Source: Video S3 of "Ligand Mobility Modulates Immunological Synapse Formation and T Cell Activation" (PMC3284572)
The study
The authors place T cells on glass-supported lipid bilayers carrying a stimulatory antibody. By changing the ratio of two lipids (DMPC and DPPC) they change how freely the antibody can diffuse in the bilayer, and they test what this does to T cell signalling.

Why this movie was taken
It is one of a set comparing two GFP-tagged signalling proteins, ZAP70 and SLP76, on low mobility and fluid bilayers. Here a Jurkat T cell (by the methods, the SLP76-deficient J14 line stably expressing SLP76-GFP) sits on a low mobility bilayer coated with the anti-CD3 antibody OKT3. Grey signal is SLP76-GFP, an adaptor protein recruited into signalling microclusters after T cell receptor engagement. Single-channel live TIRF, which shows fluorescence close to the contact surface, 60x objective, 37°C. The caption gives a length of 90 s; the file has 90 frames, so probably about 1 s apart, although the methods state 0.1 s acquisition. No clock or scale bar.

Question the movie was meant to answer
How do SLP76 microclusters behave over time when the stimulating ligand has low mobility?

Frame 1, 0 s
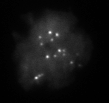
This T cell has already engaged the bilayer and is signalling: its SLP76-GFP is split between a dim, diffuse pool across a lobed, spread footprint and about fifteen compact microclusters. OKT3 binds the CD3 chains of the T cell receptor. From other work, Lck then phosphorylates CD3, ZAP70 docks there and phosphorylates LAT and SLP76, and Gads bridges SLP76 to LAT. SLP76 in turn gathers Vav, Nck, Itk and PLCγ1, linking the receptor to calcium signalling and actin.

On fluid bilayers, actin flow normally carries receptor clusters toward the contact centre, where signalling tends to end. Here OKT3 diffuses poorly, so bound receptors should resist that pull. The test is whether SLP76 stays with them, persists or disperses, or moves off on its own, as reported for SLP76 on immobilised antibody.

Most clusters lie in the inner part of the contact, with a few nearer the edge, including a short row of three with the brightest at one end. Brightness varies widely, so clusters probably hold different amounts of SLP76, perhaps because they differ in age, though distance from the glass also affects TIRF signal. They have not merged into one central mass. A single frame cannot show whether the inner ones formed there or travelled inward.

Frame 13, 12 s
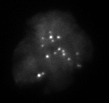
The cell is carrying many of its SLP76 microclusters inward, so low ligand mobility has not frozen them. Clusters on opposite sides converge on the contact's dim middle: the brightest upper one advances steadily for about 8 s, then slows, while the right-hand and lower clusters also move inward. An inner bright cluster barely moves, arguing against whole-cell drift.

Actin flow or transport along microtubules, as reported for SLP76 elsewhere, could drive this. SLP76 may be leaving poorly mobile receptors behind, or still moving with them; without a receptor label, this movie cannot tell.

SLP76 content also changes. Two clusters toward the right edge brighten, probably by recruitment. From about 8 s a faint cluster sits behind the brightest upper one, either shed from it or newly assembled. The row of three becomes two, through fusion or loss of one. Meanwhile the cell draws in its finger-like protrusions and reshapes its lobes, suggesting active edge actin.

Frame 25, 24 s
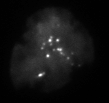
The cell keeps pulling its SLP76 clusters inward, and the movement comes in bursts. The brightest upper cluster nearly stalls until about 20 s, then it, its right-hand neighbour and the fainter clusters around them speed up together toward the centre. The inner bright cluster barely moves and the upper margin edges outward, so this is not whole-cell drift. Such shared timing suggests a regional driver, probably a surge of actin flow or contraction, though coordinated microtubule transport remains possible.

Convergence has not yet produced a central mass. Two middle clusters now touch but remain distinguishable, while a dimmer companion separates from them at the end. The large lower cluster stretches toward its small neighbour, as if pulled or gaining material.

Toward the right edge, an elongated cluster splits: one part travels inward and stays dim, while the part left behind fades by about half. Another cluster moving in nearby also dims. The earlier brightening there was therefore short-lived; the fading clusters are probably losing SLP76, although lifting from the glass would also dim them. A faint punctum in the upper lobe may be a new assembly.

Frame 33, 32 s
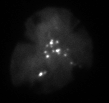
The cell keeps gathering its SLP76 clusters into a tighter inner group, and clusters are now starting to join. The touching middle pair becomes one compact bright patch, through fusion or overlap too close to resolve. The brightest upper cluster and its right-hand neighbour pause, then move inward together after about 29 s, while those on the left and right advance throughout. This again suggests regional bursts of actin flow, probably on top of steadier transport. The inner bright cluster stays nearly still, perhaps because it already sits where forces balance.

The faint cluster behind the brightest upper one closes up until they touch, so if it was shed, it was not left anchored. The large lower cluster's small neighbour pulls away inward, so the earlier stretching looks more like separation than growth.

SLP76 turnover remains uneven: the upper right-hand cluster dims, while the fragment that split off near the right edge slows down and roughly doubles in brightness, probably by recruitment, so it was not simply disassembling. The notches between the lobes also deepen, showing local edge retraction.

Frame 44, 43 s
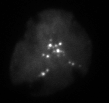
The cell keeps drawing peripheral SLP76 clusters inward, but its inner clusters now separate and exchange places rather than coalescing. The middle patch I thought might be fused comes apart after about 34 s: one part crosses toward the upper group while the brighter part stays put. Likewise, the left pair touches, then parts by 41 s, and the upper right cluster brightens, slides sideways, then turns inward. Such divergent paths fit a single converging actin flow poorly; microtubule transport or local actin forces could explain them.

The brightest upper cluster moves on while its faint companion dims and drifts slightly outward, so their contact was temporary and the companion is not simply held in place. The large lower cluster also advances but loses about a quarter of its SLP76 signal and trails a faint tail, probably shed SLP76 or material held by slow receptors.

Assembly continues: near the right-hand notch, a second cluster brightens beside the first and both creep inward. Meanwhile the upper left lobe retracts.

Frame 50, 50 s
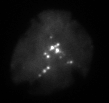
The cell now moves SLP76 in two directions: most clusters still converge, but two faint ones travel outward. The brightest upper cluster and its right-hand neighbour close on the inner group, and the large inner cluster stays put as a dim companion is drawn against it, through fusion or unresolved overlap. Meanwhile the faint upper cluster continues steadily away, mostly before 48 s, and another faint one leaves the inner cluster toward the lower right. Outward movement against convergence is hard to explain by inward actin flow alone. Outward actin waves carry receptor clusters in primary T cells but were reported missing in Jurkat cells (PMC12936205), so microtubule transport or loose wandering after release is possible; two faint puncta cannot decide.

The lower cluster's tail becomes a separate punctum that hardly moves while its parent advances, consistent with shed SLP76 held locally. The parent keeps dimming until about 47–48 s, to roughly half its earlier signal, then partly recovers as its leading neighbour brightens. The punctum holds less than half of what the parent lost and the diffuse signal around it does not dim, so part of the SLP76 probably dispersed from the membrane rather than lifting out of the TIRF field. Near the right-hand notch, the pair creeps inward, its outer member brightening, while the outermost punctum fades.

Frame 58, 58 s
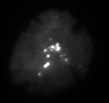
The cell now packs its SLP76 clusters more tightly, both in the inner group and below it, and loads the lower ones with more SLP76. The lower cluster gains on its leading neighbour as both advance and brighten, and by 57–58 s they form one short rod, through fusion or unresolved contact. Their combined signal more than doubles from its low near 47 s while the diffuse signal around them stays level, so this is probably renewed recruitment rather than closer apposition to the glass. The shed punctum behind lags, still consistent with local anchoring, but it also brightens.

The two still inner clusters now behave differently: the large middle one shifts toward its upper neighbour, so it was not permanently fixed, while the left one stays where it has been since the start. The left cluster's small partner brightens and leaves it to join the upper group, again suggesting locally differing forces. The brightest upper cluster loses a little intensity as small fragments separate from it.

Both outward-moving clusters stop and drift slightly inward. This weakens the case for microtubule transport: changing local actin forces could also explain the reversals.

A faint punctum appears in the upper lobe near 55 s, probably new assembly, while the upper-right notch deepens through local retraction.

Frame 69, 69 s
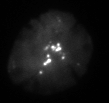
The cell is still assembling and importing SLP76 clusters, without resolving them into one central mass. The lower rod stretches into a dumbbell as its leading end advances faster, so the pair had not durably fused. The leading end gains roughly half again as much SLP76 signal while the trailing end holds or gains slightly, so the leader probably recruits SLP76 from the cytosol and need not take it from its partner. The middle-left cluster ahead barely moves.

The left member of the upper group loses intensity and draws out into a short, faint chain, probably by shedding SLP76 under pull. Bridging material within that group gathers onto the right-hand cluster, leaving the two brighter patches more distinct.

After about 63–65 s, the right-hand cluster and the right-edge punctum move inward more clearly, and the upper-lobe punctum follows a few seconds later after sliding mostly sideways. A spreading surge of actin flow could do this, but the staggered starts do not require a shared driver. The upper-lobe punctum brightens, supporting new assembly, and a faint companion appears behind it. The shed lower punctum creeps inward too, so its anchoring is slow slippage at most. Meanwhile the left edge advances and the upper-right notch narrows, showing renewed spreading.

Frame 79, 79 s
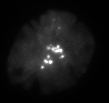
The cell keeps importing SLP76 clusters and packs its upper group into a nearly continuous, irregular mass, but one with internal gaps rather than a single fused centre. From about 74 s, bridging signal rejoins the two brighter patches while the small cluster above presses inward. The faint chain beside them condenses by 72 s, so its stretching did not end in dispersal.

Below, the dumbbell has split by 71 s. Its trailing part becomes compact and draws alongside the leader, which slips slightly sideways and outward and loses some of the SLP76 signal it had gained, so the two end up with similar content. Reversible recruitment fits this better than one-way transfer between them. The shed punctum steadily closes on them and keeps brightening, so it was not durably anchored and is probably recruiting SLP76 itself.

The upper-lobe punctum travels inward steadily while its faint companion drifts sideways, again suggesting locally differing actin forces or separate microtubule tracks. The right-edge punctum fades, probably through disassembly. Meanwhile the right edge advances and a notch deepens in the lower margin.

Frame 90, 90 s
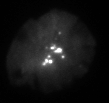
The cell gathers part of its upper SLP76 group into one compact mass, but splits off the rest, so it ends with separate inner clusters rather than a single centre. The small cluster above presses into the right-hand patch and is indistinguishable from it by about 86 s, through fusion or unresolved overlap. The faint chain draws into the left-hand patch, leaving one dim punctum behind, while bridging signal is lost by 90 s. The earlier near-continuous mass was therefore transient contact.

Below, the shed punctum reaches the trailing cluster while the leader barely moves, supporting slow dragging rather than durable anchoring. The middle-left cluster has hardly moved all along and is now dimmer, probably losing SLP76 while its neighbours keep theirs. The upper-lobe punctum keeps travelling inward, but its faint companion disappears, probably through disassembly. Meanwhile the upper notches fill as the edge spreads, probably through actin polymerisation.

In this cell, low ligand mobility has prevented neither inward movement nor growth: SLP76 in clusters has risen to roughly 1.8 times its starting level over 90 s, while the diffuse signal stays level, so recruitment has outpaced loss. Without receptor or cytoskeletal labels, whether SLP76 moves with its receptors, and what drives it, stays open.

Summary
This T cell's OKT3-bound receptors should activate Lck and ZAP70, which phosphorylate LAT and SLP76 so that SLP76 gathers in microclusters; this chain is known from other work, and the movie reports only SLP76. At 0 s about fifteen clusters lie scattered across a lobed contact. The cell carries many inward, with neighbouring upper clusters moving in shared bursts from about 20 and 29 s. One inner bright cluster stays nearly still throughout and slowly dims late on, while a second one shifts only in the 50s. From 34 s some clusters separate, cross paths or briefly move outward. The lower cluster sheds a punctum and loses about half its signal by 47 s; then it and its leading neighbour regain SLP76, together rising about threefold by the late 60s, form a dumbbell and split by 71 s. The punctum catches up by 90 s. A new punctum appears in the upper lobe near 55 s and travels inward, while some right-edge clusters fade. Meanwhile the edge loses its fingers, alternately retracts and advances, and ends rounder and about a sixth larger in area. By 90 s the clusters are fewer, mostly brighter and grouped near the middle, but not one mass. Together they hold roughly 1.8 times their starting signal while the diffuse signal stays level, so recruitment exceeds loss. Actin flow probably drives much of the movement, perhaps with microtubule transport, which is needed for SLP76 centralisation in other work (PMC7609836).

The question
In this cell, SLP76 microclusters on the low mobility ligand stay mobile and mostly persist for 90 s. They converge, touch, split and change brightness, and gain SLP76 overall, while a few assemble or fade. The frames at 0, 24, 50, 69 and 90 s show convergence; 50 and 69 s show the lower clusters contacting and stretching, and 90 s shows them apart with the punctum beside them. The movie answers the descriptive question fairly clearly, but alone only partly shows what low mobility does. The companion movies help, at one cell each and assuming equal scale and timing: ZAP70 clusters, which should mark the receptors, barely move on the low mobility bilayer but move inward on the fluid one, while SLP76 clusters on the fluid bilayer move less than here. SLP76 therefore probably moves without needing a mobile ligand, and may be pulled off slow receptors, as seen for some signalling domains on coverslip-bound antibody (PMC6336795). No cell carries both labels, so this stays an inference. Nor can the movie show the start of contact, whether the clusters still signal, or how fast they move, as scale is missing and timing uncertain.

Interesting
1. Neighbouring upper clusters speed up and pause together, while the upper and lower clusters move at unrelated times. This could reflect local pulses of actin flow or myosin contraction. Fairly sure of the shared timing between neighbours, unsure of the cause. Image SLP76 with F-actin and a myosin II reporter, then inhibit each, using ROCK inhibition or a suitable blebbistatin derivative for myosin.

2. Clusters often touch without lasting fusion: the middle patch parts after 34 s and the lower rod by 71 s. They could be separately scaffolded LAT–SLP76 assemblies, or vesicles docked side by side. Quite sure of the separations, unsure of their nature. Use super-resolution imaging with LAT and vesicle markers, and photoconvert one partner to detect mixing.

3. The lower cluster sheds a punctum, halves, then regrows with its neighbour, while the punctum lags, then follows and brightens. The punctum holds less than half of the loss and the surrounding diffuse signal stays level, so SLP76 probably leaves and rejoins from the cytosol, with receptor drag perhaps holding part back. Fairly sure of the sequence, low confidence in the mechanism. Label OKT3, apply FRAP to single clusters, and track membrane height with a membrane dye.

